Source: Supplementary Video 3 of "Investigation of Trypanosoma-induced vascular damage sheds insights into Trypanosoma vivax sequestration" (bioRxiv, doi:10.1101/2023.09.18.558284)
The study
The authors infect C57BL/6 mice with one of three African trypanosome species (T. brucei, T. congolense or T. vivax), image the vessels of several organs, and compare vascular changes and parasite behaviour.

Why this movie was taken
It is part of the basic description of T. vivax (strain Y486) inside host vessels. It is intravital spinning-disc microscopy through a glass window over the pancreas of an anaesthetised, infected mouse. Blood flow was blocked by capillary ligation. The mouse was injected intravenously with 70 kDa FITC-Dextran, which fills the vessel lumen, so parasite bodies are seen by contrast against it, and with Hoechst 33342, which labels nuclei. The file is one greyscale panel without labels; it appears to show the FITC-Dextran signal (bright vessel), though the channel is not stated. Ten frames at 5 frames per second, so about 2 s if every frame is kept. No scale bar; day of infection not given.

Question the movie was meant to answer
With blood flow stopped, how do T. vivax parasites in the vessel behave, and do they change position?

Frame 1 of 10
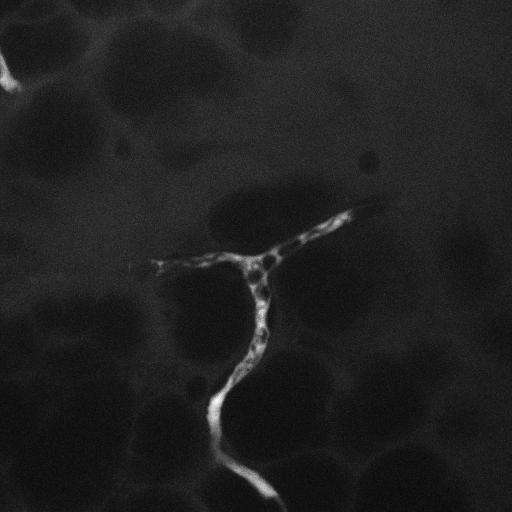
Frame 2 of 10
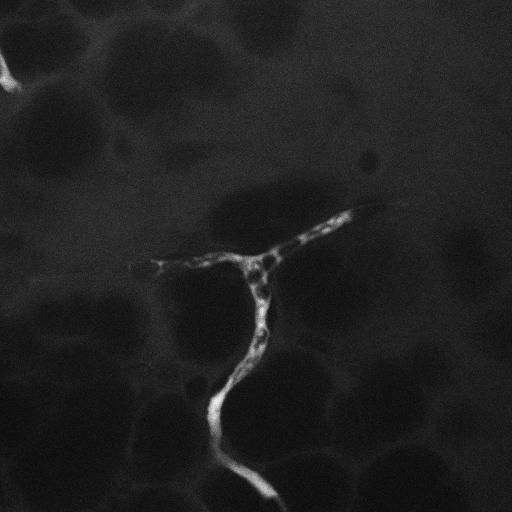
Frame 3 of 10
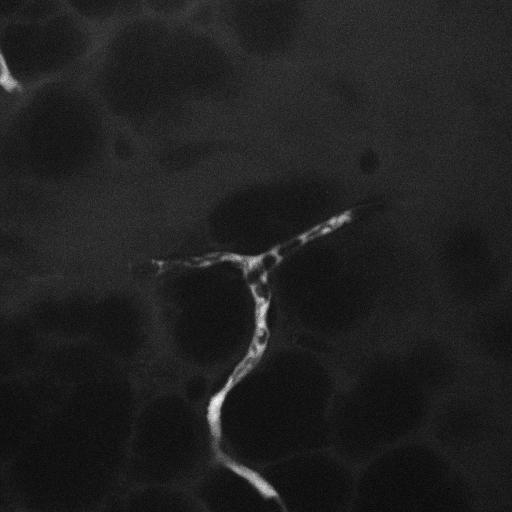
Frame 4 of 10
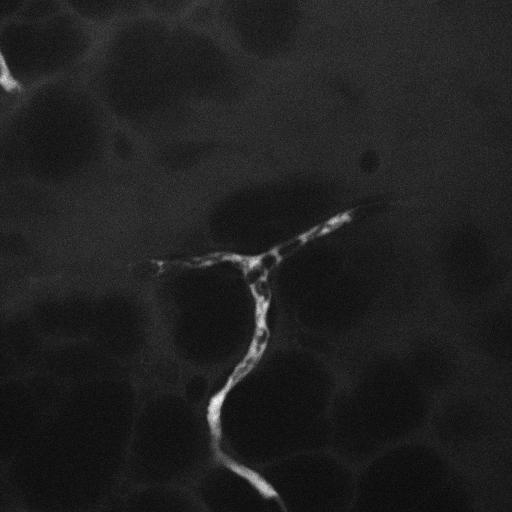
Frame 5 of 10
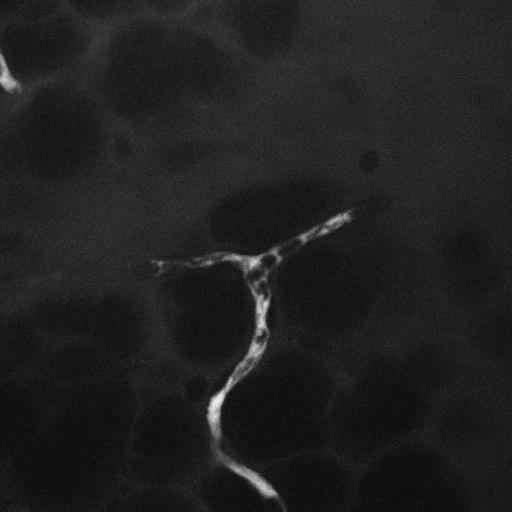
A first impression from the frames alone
A flexing body keeps one part in a wall pocket for the whole movie, suggesting anchorage or a confined niche. Frames: a dye-free profile stays in the same small outpocket in all ten frames. Its lower part shortens (frame 5), reappears (frame 6), becomes oblique (7-8), extends as a chain of patches (9) and swings away (10), while the upper arm stays by the wall. Knowledge: flagellar beating bends trypanosomes and would normally displace a free swimmer. Inference: one part is held by the endothelium, or the pocket traps it. The bulge is the only obvious local widening of this segment, so the pocket may pre-exist and trap the parasite, or prolonged pushing may have helped make it. Against this: 1.8 s is short, and a tipped biconcave red cell with dextran in its dimple could also give a dark hook around a bright bead.

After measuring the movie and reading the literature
Wriggling body keeps one part near capillary wall
In one blocked capillary, one dark body (probably a parasite, not proven) changes shape while one part stays by the wall for about two seconds, which fits, but cannot show, the wall attachment the authors already describe; the supposed wall pocket looks like an ordinary step in vessel width.

African trypanosomes beat constantly, so a cell that keeps one part in place while the rest wriggles is a candidate for attachment to the vessel wall. The first reader saw one such cell in a ligated pancreatic capillary and suggested anchorage, or confinement in a wall pocket.

What could not be tested comes first. This file has no nuclear channel to prove that the body is a parasite, no third dimension to show contact and no return of flow to test holding. The one test available, staying dark, is also passed by a presumed red cell in the same vessel, so it is not specific.

The core observation holds for 1 body in 10 of 10 frames. The field is stable to 0.14 px. A dark arm by the outer wall stays at 42-65 grey levels against about 193 for dye, while a spot some ten pixels below swings between 79 and 179. A dark core survives four thresholds and two masks. The lower part shortens, returns and swings much as described.

The pocket does not hold up. A neck about 12 px wide opens to 16 px and stays about that wide for some 25 px; the outpocket is the shoulder of that step, and the same wall bulges as far upstream. A slow 0.3-0.4 px outward edge shift is confounded by dye. In Video 4 a similar shoulder keeps its outline when dye replaces the body. None of four other movies shows a body held in a pocket.

My best explanation is a T. vivax cell beating in place with one part at or near the wall (about 45%). The dark profile reaches about 8-12 um on a scale estimated by eye, longer than a red cell in several frames. Video 5's single parasite bends while its centroid stays within about 6 px, under flow by its legend. Against adhesion, a brighter rim separates arm from tissue in 60 of 60 row-frames, and free T. vivax can tumble locally for 2 s or longer, more than this 1.8-s movie. A jammed parasite (25%) and a deformed red cell nudged by a neighbour (25%) remain open.

The paper already makes the general point: it separates sequestered from free parasites by motility in these videos and says most appear attached by the flagellum (Fig 6A; legends). The nearest other paper, PMC9307270, describes T. congolense moving while attached at one wall spot. Only the pocket would be new, and the evidence is against it.

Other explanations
(1) A non-adherent parasite that happens to stay, jammed in a capillary 12-17 px wide without flow: about 25%. For: ligation; bright rim around the arm; free T. vivax can tumble 2 s or more inside a 25-um circle, 23-63% tumblers by strain. Against: the arm holds to a few pixels, tighter than tumbling requires. (2) A deformed or tilted red cell, its dimple giving the bright bead (122-157 grey), nudged by a moving parasite: about 25%. For: compact profile in frames 1, 3 and 5; presumed red cell and deforming left cell in the same vessel also stay dark. Against: extended shape in frames 2, 9 and 10; lobe reshaping. (3) A confining wall pocket, pre-existing or pushed out: about 5%. For: only the 0.3-0.4 px edge shift. Against: 0 of 4 other movies show it; neck-to-wide profile explains the bulge; Video 4's shoulder keeps its edge (SD 0.14-0.28 px, y 252-256) when dye replaces the body.

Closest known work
Nearest: PMC9307270 (opened at passages): T. congolense in mouse; sequestered cells defined as not displacing while body and flagellum move, 'attached at the same spot of the vessel wall'; attachment by mid-body, posterior, flagellar tip or variable was assessed; adhesion up to 8 h. Differs in species and recording length. Source preprint 10.1101/2023.09.18.558284 (opened): same organism and behaviour. What is left as new: only the wall pocket, which the evidence does not support. PMC6759355 (opened at passages): T. carassii in zebrafish, posterior end anchored to endothelium for seconds with the flagellum free. PMC11865532 (opened at passages): T. congolense flagellum tip and endothelial filaments in engineered vessels. PMC4752354 (opened at passages): free T. vivax can tumble in place for 2 s or more. PMC4884851 (abstract opening only, from search): T. vivax adhesion to sheep red cells, another possible contact.

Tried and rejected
Drift or bleaching: rejected. Bulge as unique widening: rejected; horizontal scans above y 300 discarded because the edge jumped from the faint wall rim to the lumen. Perpendicular values at y 284-296 have the same fault (SD up to 5.2) and were not used. Wall pushed by the body: not shown (SD about 0.2 px, confounded shift of 0.3-0.4 px). Centroids in fixed boxes not used, because the box limits them. Always-dark test as proof of holding: rejected, since a presumed red cell passes it. Finding a fixed point in Video 5: not found; the centroid is steadiest, and both segmented ends move (left end y 25-42, right end x 81-93), possibly because the thin flagellum is cut off. Which end of the body is in the shoulder could not be settled. Video 4 left-edge values partly fail (SD up to 6.8 px) and were not used.

